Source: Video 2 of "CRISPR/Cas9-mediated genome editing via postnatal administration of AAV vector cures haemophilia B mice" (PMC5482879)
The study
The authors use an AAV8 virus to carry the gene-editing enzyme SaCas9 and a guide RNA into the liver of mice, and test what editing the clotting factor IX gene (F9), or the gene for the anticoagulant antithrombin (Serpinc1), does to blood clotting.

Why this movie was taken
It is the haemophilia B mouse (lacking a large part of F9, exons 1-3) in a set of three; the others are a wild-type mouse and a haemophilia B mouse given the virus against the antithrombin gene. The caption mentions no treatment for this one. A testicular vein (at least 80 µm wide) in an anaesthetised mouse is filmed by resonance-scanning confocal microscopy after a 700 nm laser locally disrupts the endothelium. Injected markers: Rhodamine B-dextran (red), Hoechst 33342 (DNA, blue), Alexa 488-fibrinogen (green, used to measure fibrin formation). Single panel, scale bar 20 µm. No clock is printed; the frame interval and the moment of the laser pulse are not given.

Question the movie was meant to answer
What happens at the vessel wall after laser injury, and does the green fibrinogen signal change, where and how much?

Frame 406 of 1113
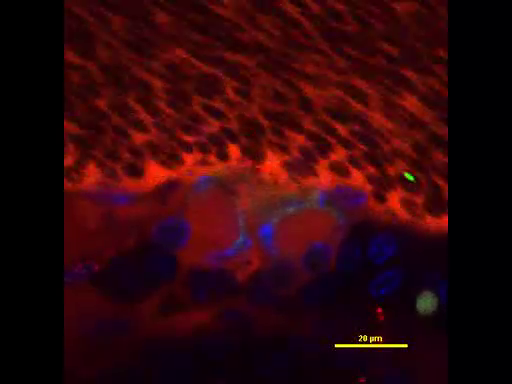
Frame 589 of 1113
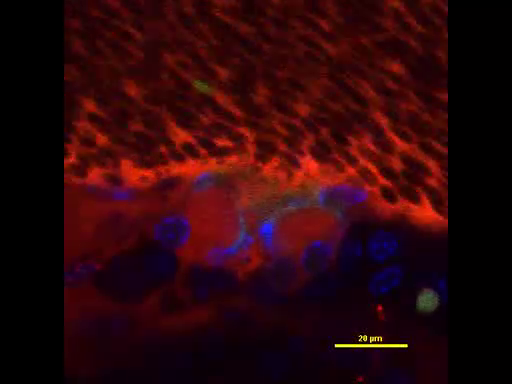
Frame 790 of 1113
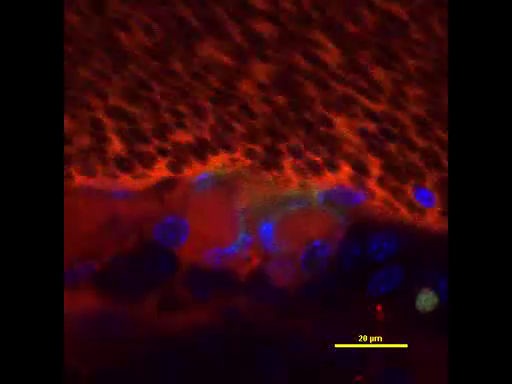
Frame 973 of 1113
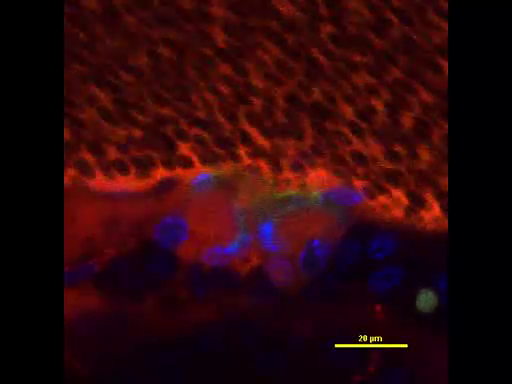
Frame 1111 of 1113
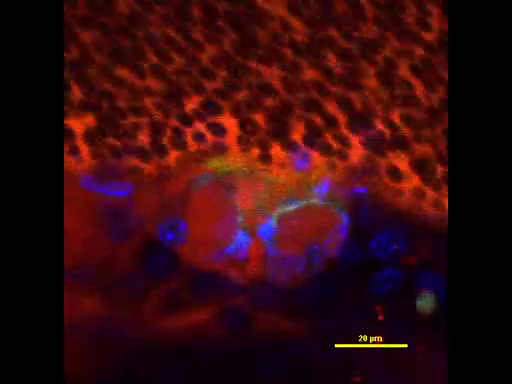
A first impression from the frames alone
A previously dextran-excluding cell beneath the injury fills with dextran late. Seen: the profile is dark until about frame 620, fills gradually between about 640 and 720, then holds dextran, with weak Hoechst signal; the adjacent space does not brighten then and large dark cells nearby still exclude dextran. Inference: delayed plasma-membrane failure, meaning laser damage spreads to a neighbour long after the pulse. Such a lysed cell could expose phosphatidylserine and tissue factor. Gradual depth drift remains an alternative.

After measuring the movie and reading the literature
One cell beside a laser wound leaks late
In one film of a laser-injured mouse vein, one small cell under the wound starts to take up the red blood tracer more than halfway through, while the five other dark spots measured near it do not, which suggests that its membrane gave way late.

No death marker, impermeant dye, z-stack or unlasered control exists for this film, so what follows shows that a cell filled with tracer and only infers why.

Beneath the laser wound in this haemophilia B vein is a round profile about 8 µm across that excludes the red blood tracer for more than half the film. The first reader saw it fill late. It does: 1 of 6 dark regions measured, in one movie.

Red is flat near 39 units until frame 649, then rises with a sharp start to about 70, roughly 60% of the adjacent dextran-filled space, and stays there. An onset with exponential approach fits better than a logistic, although its fitted plateau is too high. Centre and rim brighten together. The plasma and the adjacent space do not step; two dark controls rise briefly by about 5 units and fall back.

Focus drift was the serious rival, because the plane wobbles and the cell signal follows it. When frames before and after are paired by likeness of everything but the cell, the cell gains 31.8 units and the dark neighbour changes by -0.1; pairs wholly before the rise differ by 0.4. A prediction from the surroundings expects 36-41 where 67-73 are seen. The plane changed little during the rise. These tests share one image and are not independent. The focus sweep in the last frames shows the cell still filled, but those planes best match frames after onset, so it does not exclude drift.

The best reading, about 0.65, is that one cell's membrane gave way late. If the film spans the 5 minutes of Figure 4d, filling began near 175 s (inferred clock). A cleft opening around the cell or free dye staining remains possible. An interstitial-looking patch at the left edge also stepped up about 35 frames later and much faster, and two further late step sites were not followed up. The nuclear speckle inside the red profile became clear only after a later plane change, and Hoechst also rose in the unfilled neighbour.

Whether the laser, scanning light or chance was the cause is untested, as is any effect on clotting. Videos 1 and 3 cannot test repetition. The paper measures only fibrin, and Figure 4c shows the cell still dark. Dextran entry into dying cells is known in culture; what is left is one instance beside a laser-injured vein in a live mouse.

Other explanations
1. Tracer entering a cleft over, under or around the cell (about 0.15). For: depth blur cannot be excluded, and an interstitial-looking patch steps up in the same period. Against: a filled disc with centre and rim rising together; faint nuclear Hoechst in the dark disc in Figure 4c by eye.
2. Free rhodamine or dye products staining a stressed cell (about 0.09). For: dextran size is not stated; red appears over the nucleus. Against: sharp onset in one profile only. It would still be a change in one cell.
3. Depth drift bringing a filled pocket into plane (about 0.08). For: the signal follows the depth wobble (0.76 before, 0.65 after). Against: matched pairs, regression, little plane change during the rise. The final sweep does not decide this, as its best-matching planes are post-onset.
4. Display or compression artefact (about 0.03). Against: flat controls, no duplicated frames, no global jump at onset.
Cause within the best explanation: laser pulse, scanning light or coincidence. The movie cannot separate them.

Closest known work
Nearest opened: PMC8720079 (passages read). Same: fluorescent dextran entering dying cells through a failing membrane. Differs: cultured cells, anti-Fas apoptosis over hours. Left as new: one such fill, with its onset and rate, beside a laser-injured vein in a live mouse; the membrane route itself is inferred.
PMC10231993 (passages read). Same: vessel-wall change after laser injury, phosphatidylserine exposure usually reaching a plateau by 180 s. Differs: annexin V on arteriole wall, not tracer filling a cell.
PMC13738708 (abstract only available). Same: neighbours of a laser wound respond. Differs: calcium waves.
PMC8913794 (opened by keyword): laser vein injury model; the two passages returned describe no neighbour-cell filling, and the full paper was not read.
PMC12663178 and PMC10657445: search listings only, not opened.

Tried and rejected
Depth drift as main cause: disfavoured by three related tests; the end sweep was first read as a fourth test and is withdrawn as one, because it matches post-onset planes best. Global dextran, gain or focus step: rejected, plasma and adjacent space flat. Hoechst rise as proof of lysis: rejected, the unfilled neighbour also brightens. One simultaneous step shared with the left-edge patch: rejected, onsets 35 frames apart and rates about 8-fold different; a looser link is not rejected. Entry front: none found, half-times about 677-684 frames except at the left edge, 699. Event search in Videos 1 and 3: unusable. The step sites at x 68, y 216 and x 116, y 216 in Video 2 were not followed up.

